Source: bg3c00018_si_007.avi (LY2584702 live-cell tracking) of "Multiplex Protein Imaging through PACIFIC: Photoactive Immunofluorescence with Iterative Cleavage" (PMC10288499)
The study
The authors develop a multiplex immunofluorescence method using photocleavable dye linkers and combine it with live-cell tracking to relate signalling proteins to motility in U87 human glioblastoma cells.

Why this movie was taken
It belongs to a set comparing untreated cells with cells given LY2584702 (p70S6K inhibitor), erlotinib (EGFR inhibitor), AZD8055 (described as an AKT inhibitor), or LY2584702 combined with either. Here cells are in LY2584702 alone; dose not given in the main text. Cells in a 35 mm dish were filmed in an incubator (EzScope 101) for 16 h, one frame every 2 min. Single panel, grey cells on black; no fluorescent marker is mentioned. Circles and coloured lines appear to be the TrackMate (Fiji) overlay of tracked cells and trajectories; whole tracks are drawn from the first frame. The meaning of the line colours is not stated. No scale bar or clock.

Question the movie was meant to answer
How do individual U87 cells move over 16 h in the presence of a p70S6K inhibitor?

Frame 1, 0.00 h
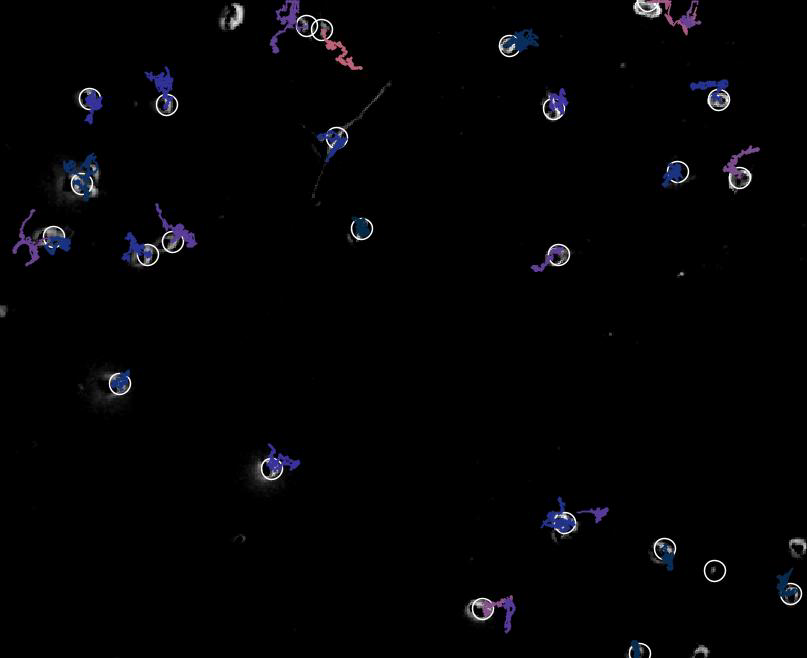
These are U87 glioblastoma cells sparsely spread on a dish, so most can crawl without touching a neighbour. Such cells normally move by pushing out actin-rich protrusions, gripping the substrate through integrins and pulling the rear forward with myosin. Growth-factor receptors such as EGFR feed this machinery through PI3K, AKT and mTORC1. mTORC1 activates p70S6K, which promotes protein synthesis through S6 and other targets and, in other cell types, also influences actin remodelling. LY2584702 blocks p70S6K, so the film asks how cells move without its activity; inhibition can also relieve feedback on PI3K–AKT, so slower movement is not guaranteed.

At the start, most cells appear as compact, bright bodies, suggesting rounded or weakly spread cells, although thin lamellae could be lost against the black background. One cell is clearly polarised, extending two long, thin processes in nearly opposite directions, and two neighbours seem to be joined by a faint bridge, perhaps a contact or a recent division. The pre-drawn tracks reveal what is coming: many cells will wander back and forth close to home, while a few will travel further along straighter paths. Without the untreated movie, this limited travel cannot be attributed to the inhibitor.

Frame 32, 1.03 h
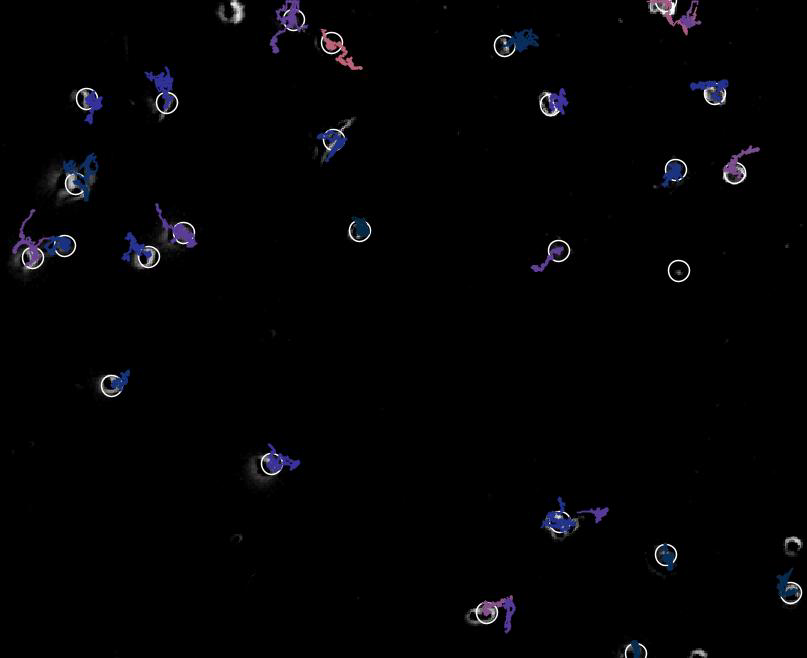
The polarised cell withdraws both long processes while its body stays almost in place, so it is changing shape rather than migrating. The processes shorten within about 20 minutes, and by 1 h a shorter, thicker extension lies along the same axis, suggesting that polarity survives. Such speed points to adhesion release, actomyosin contraction or microtubule loss rather than changed protein synthesis, although thin remnants could have faded into the background.

Other cells use the hour to part. The close pair near the upper edge moves clearly in opposite directions, and in the bridged pair one cell moves away while its partner barely shifts. On the left, what was tracked as one body resolves intermittently into two. Mutual repulsion after contact or separation of recent daughters could explain this, but no division is visible. Most remaining cells only jitter locally. Protrusion, retraction and crawling therefore still operate in this dish, presumably with p70S6K inhibited.

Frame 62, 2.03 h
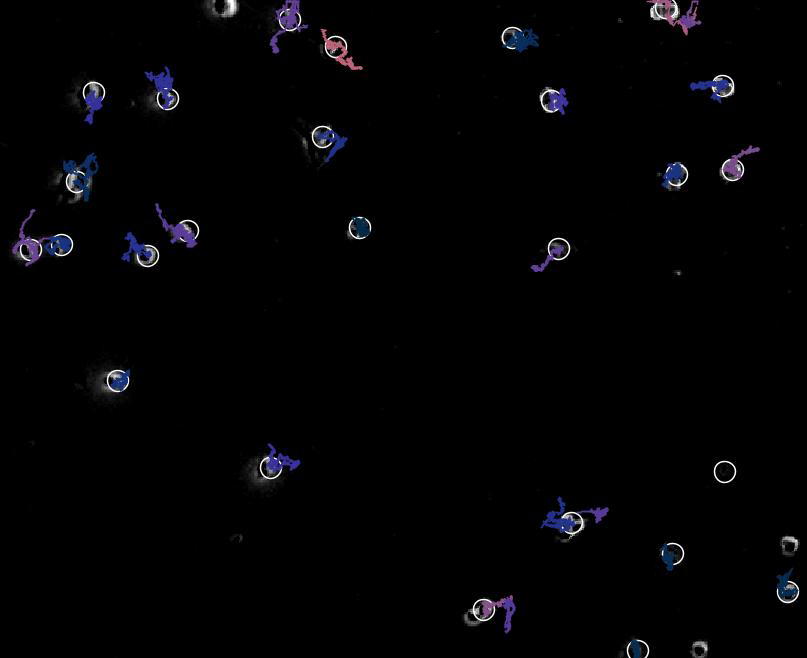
The formerly two-pronged cell now makes a small move. Its extension toward the upper edge shortens to a stub between about 1.4 and 1.7 h, while a faint fan of streaks appears on the opposite flank and sharpens; the body creeps steadily toward that fan, by about half its width. The earlier suggestion that polarity survives along the old axis now looks too strong, since the cell is abandoning one end and building a new front. The order fits adhesions releasing at the losing end while actin-driven protrusion gains grip on the new flank and myosin draws the body toward it, though thin processes may be below what the image shows.

Another cell, in the lower right of the group, stays put until about 1.5 h and then shifts roughly half a body width. The leftmost cell advances and largely retraces its path within the hour, so its protrusive activity is not being converted into lasting travel. The pair separating near the upper edge slows. Most others only jitter, consistent with weak directional persistence, but not evidence of a drug effect by itself.

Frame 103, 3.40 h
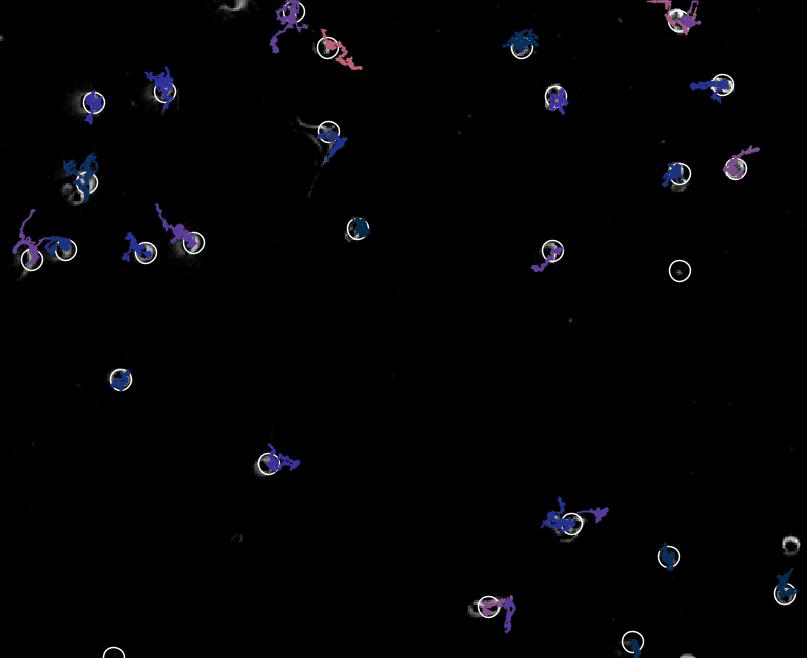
The formerly two-pronged cell rebuilds its polarity on a new flank. From about 2.5 h, two thin processes become visible on the side where its fan of streaks spread, and lengthen until 3.4 h, one toward the upper edge and one toward the lower, joined by an inward-curving edge. That outline suggests two adhesive tips anchoring a contractile actin arc, with neither tip yet winning; the body barely moves. The upper process does not regrow at the abandoned end but leaves the opposite side of the body, so the cell has turned its polarity instead of restoring the old axis, unless a thin process had simply been invisible. Microtubules probably support the new processes.

Meanwhile two isolated cells below the left-hand group lose their diffuse skirts, one by about 3.2 h and the other by 3.4 h, leaving compact, ring-like bodies. The staggered timing argues against a uniform lighting change and fits lamella retraction or partial rounding, though local focus could contribute. One cell in the left group travels about a body width by 2.7 h, then slows, so migration still comes in short bouts.

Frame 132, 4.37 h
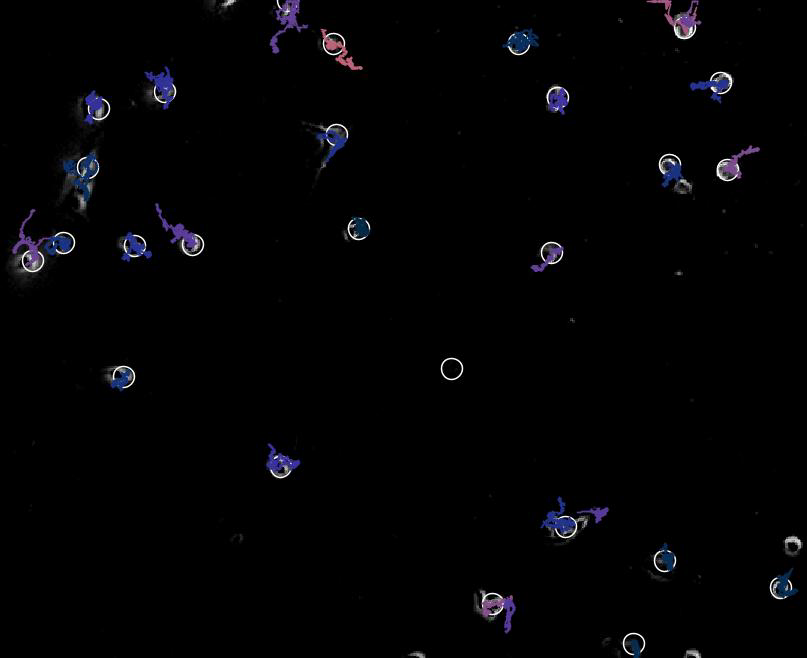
Spreading now reverses direction in several cells, and neighbours remodel out of step. The leftmost cell exchanges a narrow tail for a broad, diffuse skirt by 4.4 h with almost no body displacement, and the isolated cell that had become compact near 3.4 h regains a one-sided skirt by about 3.6 h. Its rounding was therefore brief, not a commitment to mitosis or death. Meanwhile a cell at the inner end of the left group loses its skirt by about 3.7 h. Such opposite changes fit cycles of Rac/Arp2/3-driven lamella growth and myosin-driven retraction in each cell, although local focus may alter these faint edges.

The doublet in the left group stretches lengthwise between 3.6 and 4.4 h, still in contact. At the right, another body resolves into two by 3.9 h and the pair then edges apart; contact repulsion or a recent division would both fit, but no division is visible. The two-pronged cell keeps both processes, its body creeping slightly away from them.

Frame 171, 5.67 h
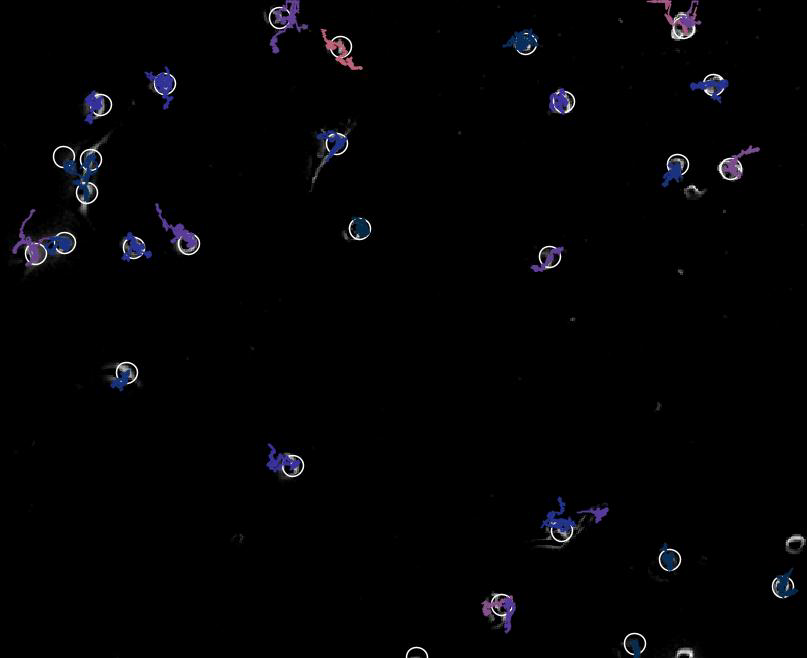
The two-pronged cell resolves its contest between tips. The upper process on its shared flank fades by about 4.8 h while the lower one sharpens; a short process is already reaching out on the opposite side by then and persists to 5.7 h, leaving a bipolar cell on a tilted axis. The body has crept only slightly toward the lower edge. Probably adhesions released at the losing tip, while microtubules and continued adhesion sustained the other; two opposed ends would pull against each other, which fits so little travel.

The left-group doublet also elongates: from about 4.8 h its upper member sends a thin process away from the contact, while the other's tail points the opposite way. Yet their bodies stay equally far apart. Contact-driven polarisation is plausible, though adhesion may hold them together.

At the right, the trailing partner of the recently resolved pair becomes irregular near 4.8 h, then crescent-shaped, edging further away. An isolated cell below centre shifts roughly half a body width, mostly after 5.2 h, so movement remains episodic.

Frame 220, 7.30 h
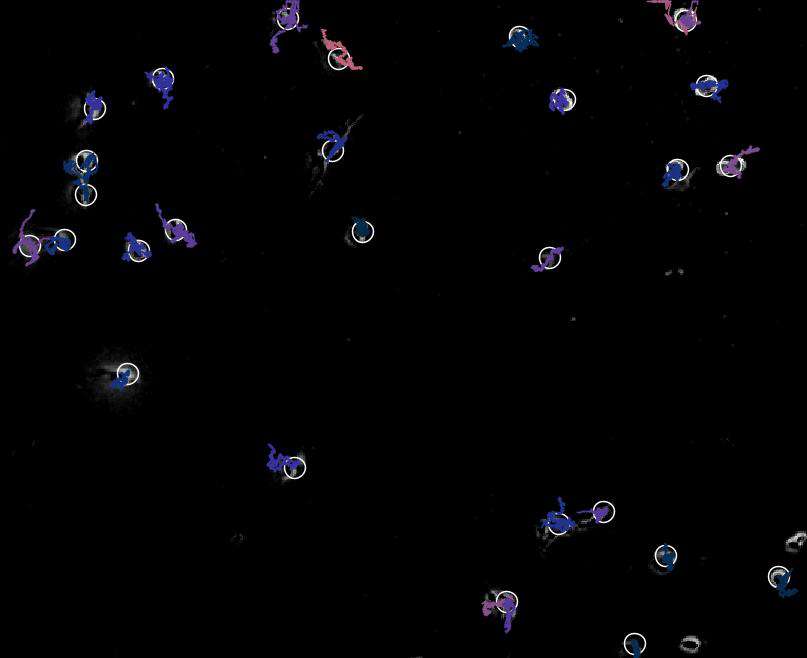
The left-group doublet gives up its elongated shape without separating. Both outward processes persist until about 7.0 h; the upper member's long process then collapses onto a rounder body within about 5 minutes, and the lower one's tail shortens to a nub by 7.1 h. The bodies, slightly further apart in mid-interval, return to their earlier spacing. So fast a collapse fits the outer adhesions releasing while the contact holds, with actomyosin recoil drawing both cells in, so their opposed polarity never became travel.

The isolated cell below that group does the reverse: from about 6.2 h its skirt widens into a broad halo while its body stays put, consistent with lamella growth in many directions giving no net pull. The formerly two-pronged cell's lower process frays and dims as its opposite one lengthens, the body creeping toward the frayed end; the longer process may be a trailing tail.

At the right, the crescent-shaped partner elongates from 6.5 h and flattens against its neighbour by 7.0 h, weakening my repulsion idea. A cell inside the left group backtracks nearly a body width, mostly after 6.5 h.

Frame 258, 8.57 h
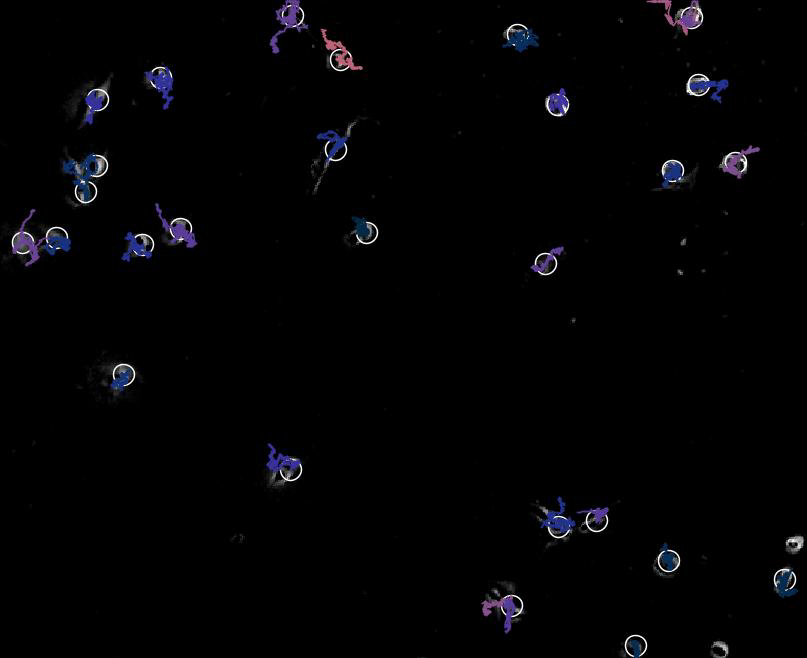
The uppermost cell on the left of the left-hand group polarises. Its diffuse skirt becomes spindle-like by about 8.4 h, with faint ends on opposite sides of the body, while the body moves under a body width. This fits lamella growth being confined to two poles, probably with actin bundles and microtubules aligning along them. The isolated cell below that group instead loses much of its broad halo by 7.9 h without moving, so its spreading again produced no travel.

In the doublet, the lower member's tail regrows by 7.5 h, the upper member briefly sends out a thin process again near 8.0 h, and both are withdrawn by about 8.4 h as the upper member compacts and sidesteps. The contact probably still holds, though their changing spacing may partly reflect tracker jumps. The formerly two-pronged cell keeps both ends and its lower process sharpens, but the body stalls, so calling the longer process a trailing tail was premature.

Near the lower edge, a compact, untracked body moves more than its own width without visible protrusions. It may be a loosely attached cell drifting, a reminder that displacement alone does not prove crawling.

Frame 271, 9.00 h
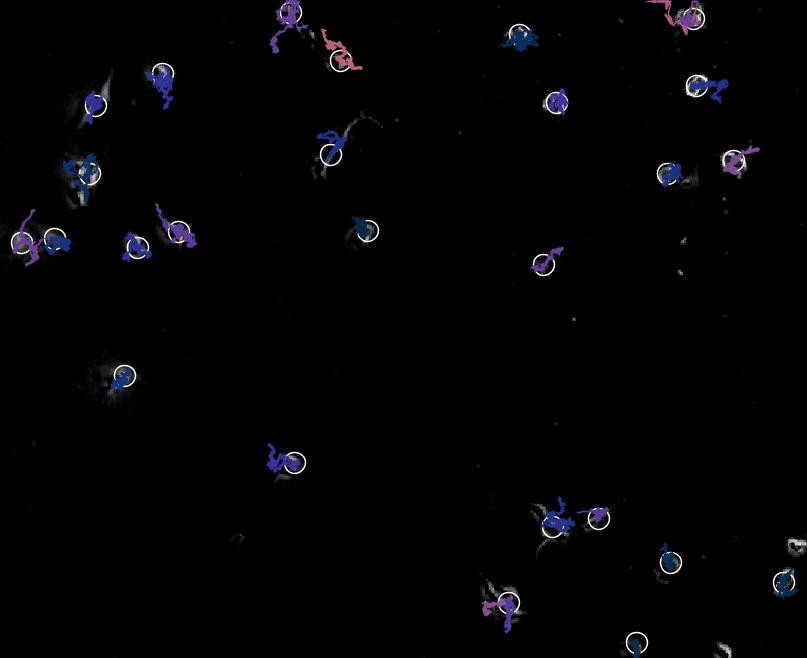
The formerly two-pronged cell reshapes its ends without clearly moving. Its lower process shortens by about 8.8 h, while the longer upper one keeps its bent tip and becomes more continuous. The body marker flickers by about a fifth of a body width and back between neighbouring frames, so it shows no net step away from the longer process. Retraction at one end without body travel fits local adhesion release while the other end stays anchored, and leaves the trailing-tail idea untested.

The polarised cell at the upper left of the group sharpens the process that points toward the upper edge, again with no movement larger than this jitter. The lower of the two isolated cells shifts about a third of a body width as its skirt shrinks to a thin arc behind it, consistent with rear retraction.

The doublet appears to stay in contact: its lower member loses its marker after 8.57 h, but its outline remains, so this is a tracking loss rather than fusion or death.

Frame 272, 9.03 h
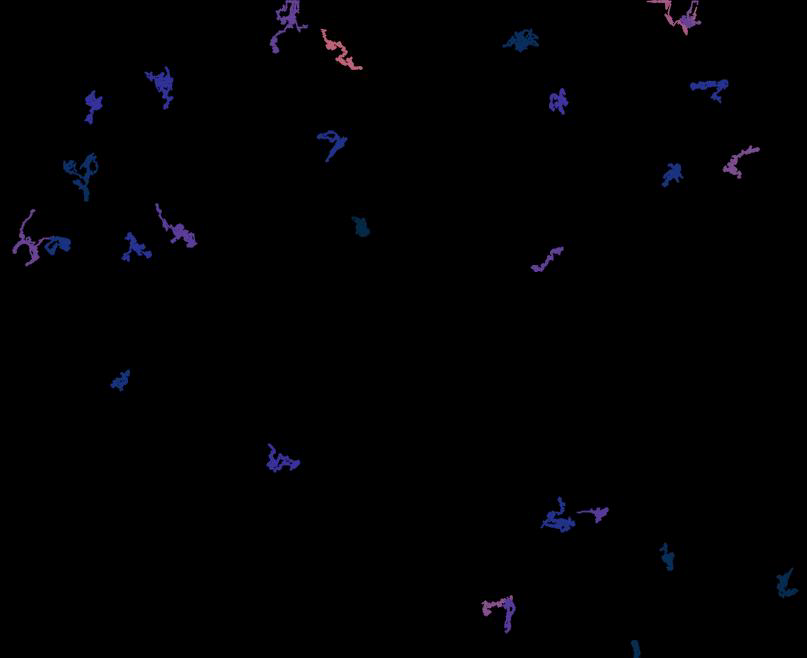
The cells cannot be followed at 9.03 h: every body, process and tracking circle vanishes within one 2-minute step, including untracked bodies, while the drawn trajectories remain. Death or detachment would not erase attached and loosely held cells all at once without leaving rounded bodies or debris, so this is almost certainly a lost image, not a response to p70S6K inhibition. Whether the formerly two-pronged cell goes on withdrawing its lower process is therefore unknown.

The exposed paths still say something about the cells. Most are compact tangles, fitting repeated small displacements with frequent turns, while only a few, such as the track just below the upper edge, stretch into longer routes. The formerly two-pronged cell's path is a hook, and at 9.00 h the cell sat close to one end of it. The doublet's branched, looping path probably mixes positions from both members, which strengthens my caution about tracker jumps there.

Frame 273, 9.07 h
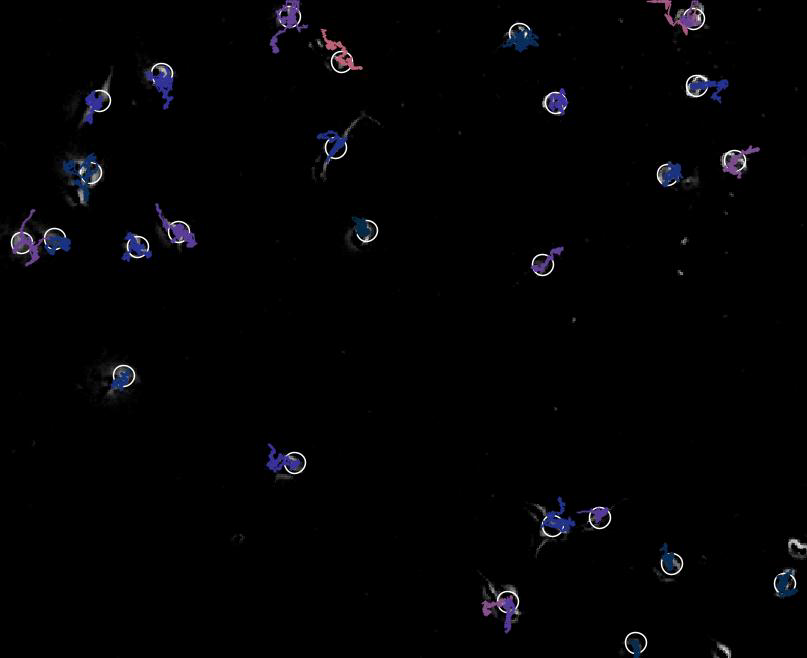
The cells are back one 2-minute step later, attached and in the same arrangement, so the blank at 9.03 h was a lost image and the population carried on through it. Cells could not detach, die and re-spread in so short a time, and no new rounded bodies or debris appear.

Their polarity also survives the gap. The formerly two-pronged cell still has its long, bent process reaching toward the upper edge and fainter, frayed streaks on the opposite side, while the upper-left polarised cell keeps its sharp process. The lower isolated cell retains the thin arc beside its body. The doublet's lower member is still outlined but carries no marker, which supports tracking loss. Such thin processes probably persist because adhesions and microtubules hold them over minutes. With so little time elapsed, neither the trailing-tail idea nor any effect of p70S6K inhibition is tested here.

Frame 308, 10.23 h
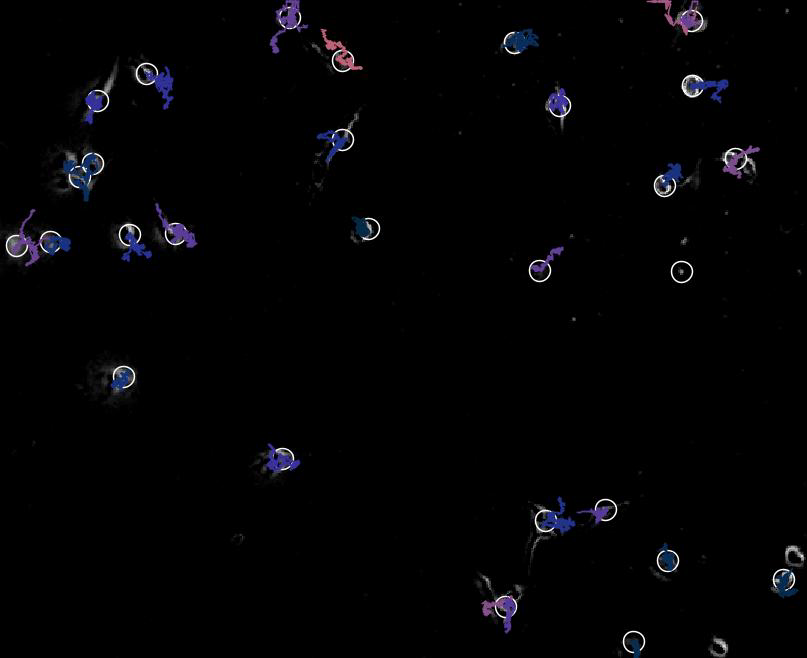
The formerly two-pronged cell shifts toward its upper process, against the idea that this was a trailing tail. The process loses its thin, bent tip and looks thicker by about 9.7 h; from then to 10.0 h the body moves roughly half a width toward that end, while faint strands on the opposite flank lengthen. The upper process was probably still gripping, so myosin could draw the body along it as the lower end became the stretched rear. Adhesion strength, more than process length, would then set direction.

The lower isolated cell also backtracks, and by 10.2 h a diffuse skirt spreads on the side it moved toward, as renewed lamella traction would produce. In the left group, the cell beside the upper polarised one crawls about two-thirds of a body width toward it after 9.4 h. The doublet spreads a broad, ragged skirt from about 9.6 h, and by 10.2 h both bodies carry markers again, close together, confirming tracking loss rather than fusion.

At the lower right, a cell extends a long process toward the cell below it, clearest from 10.0 h, while its side neighbour edges away. Polarity here is readily reassigned within an hour.

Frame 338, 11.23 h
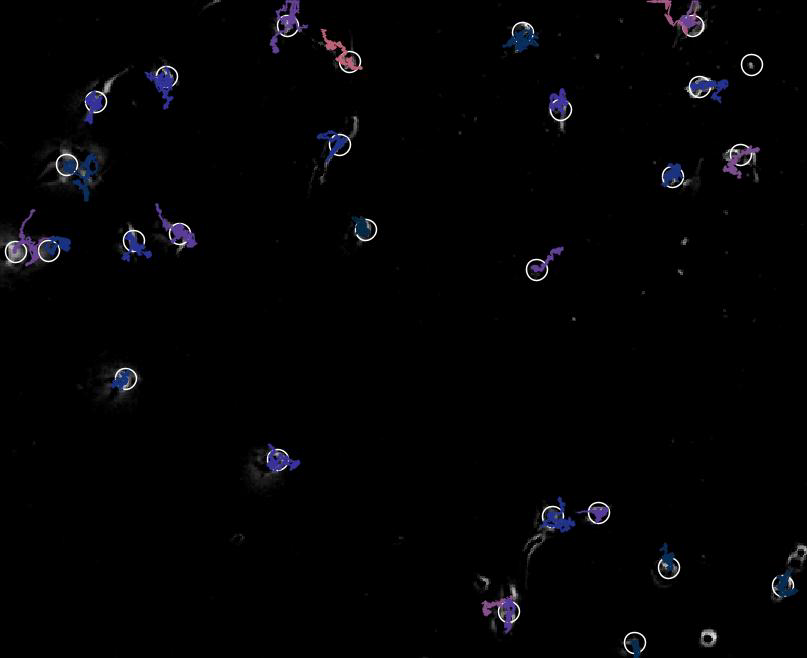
The doublet now spreads, as its members flatten onto the dish instead of pulling apart. Their joint skirt widens on opposite sides into a ragged sheet with radial streaks by about 10.7 h and stays broad, fitting Rac/Arp2/3-driven lamellae anchored by new adhesions. One marker drops out from 10.4 h, so only one member can be followed. The leftmost cell also builds a growing skirt toward the lower edge from about 10.7 h, with little travel.

The cell beside the upper polarised one crawls steadily back by about a body width after 10.4 h, undoing its outward move. The formerly two-pronged cell slips back slightly by 10.4 h and then stalls, with both ends held and the lower process sharper, so opposed adhesions probably balance.

At the lower right, the long process persists, but from about 10.9 h a two-edged swelling forms in it just below its owner: either cytoplasm entering the process or a second cell that had overlapped the first. Beside its far end, an elongated, untracked cell shortens and rounds into a ring by 11.1 h, probably through adhesion loss and cortical contraction. The process's owner and the side neighbour gradually draw closer, so their separation was temporary.

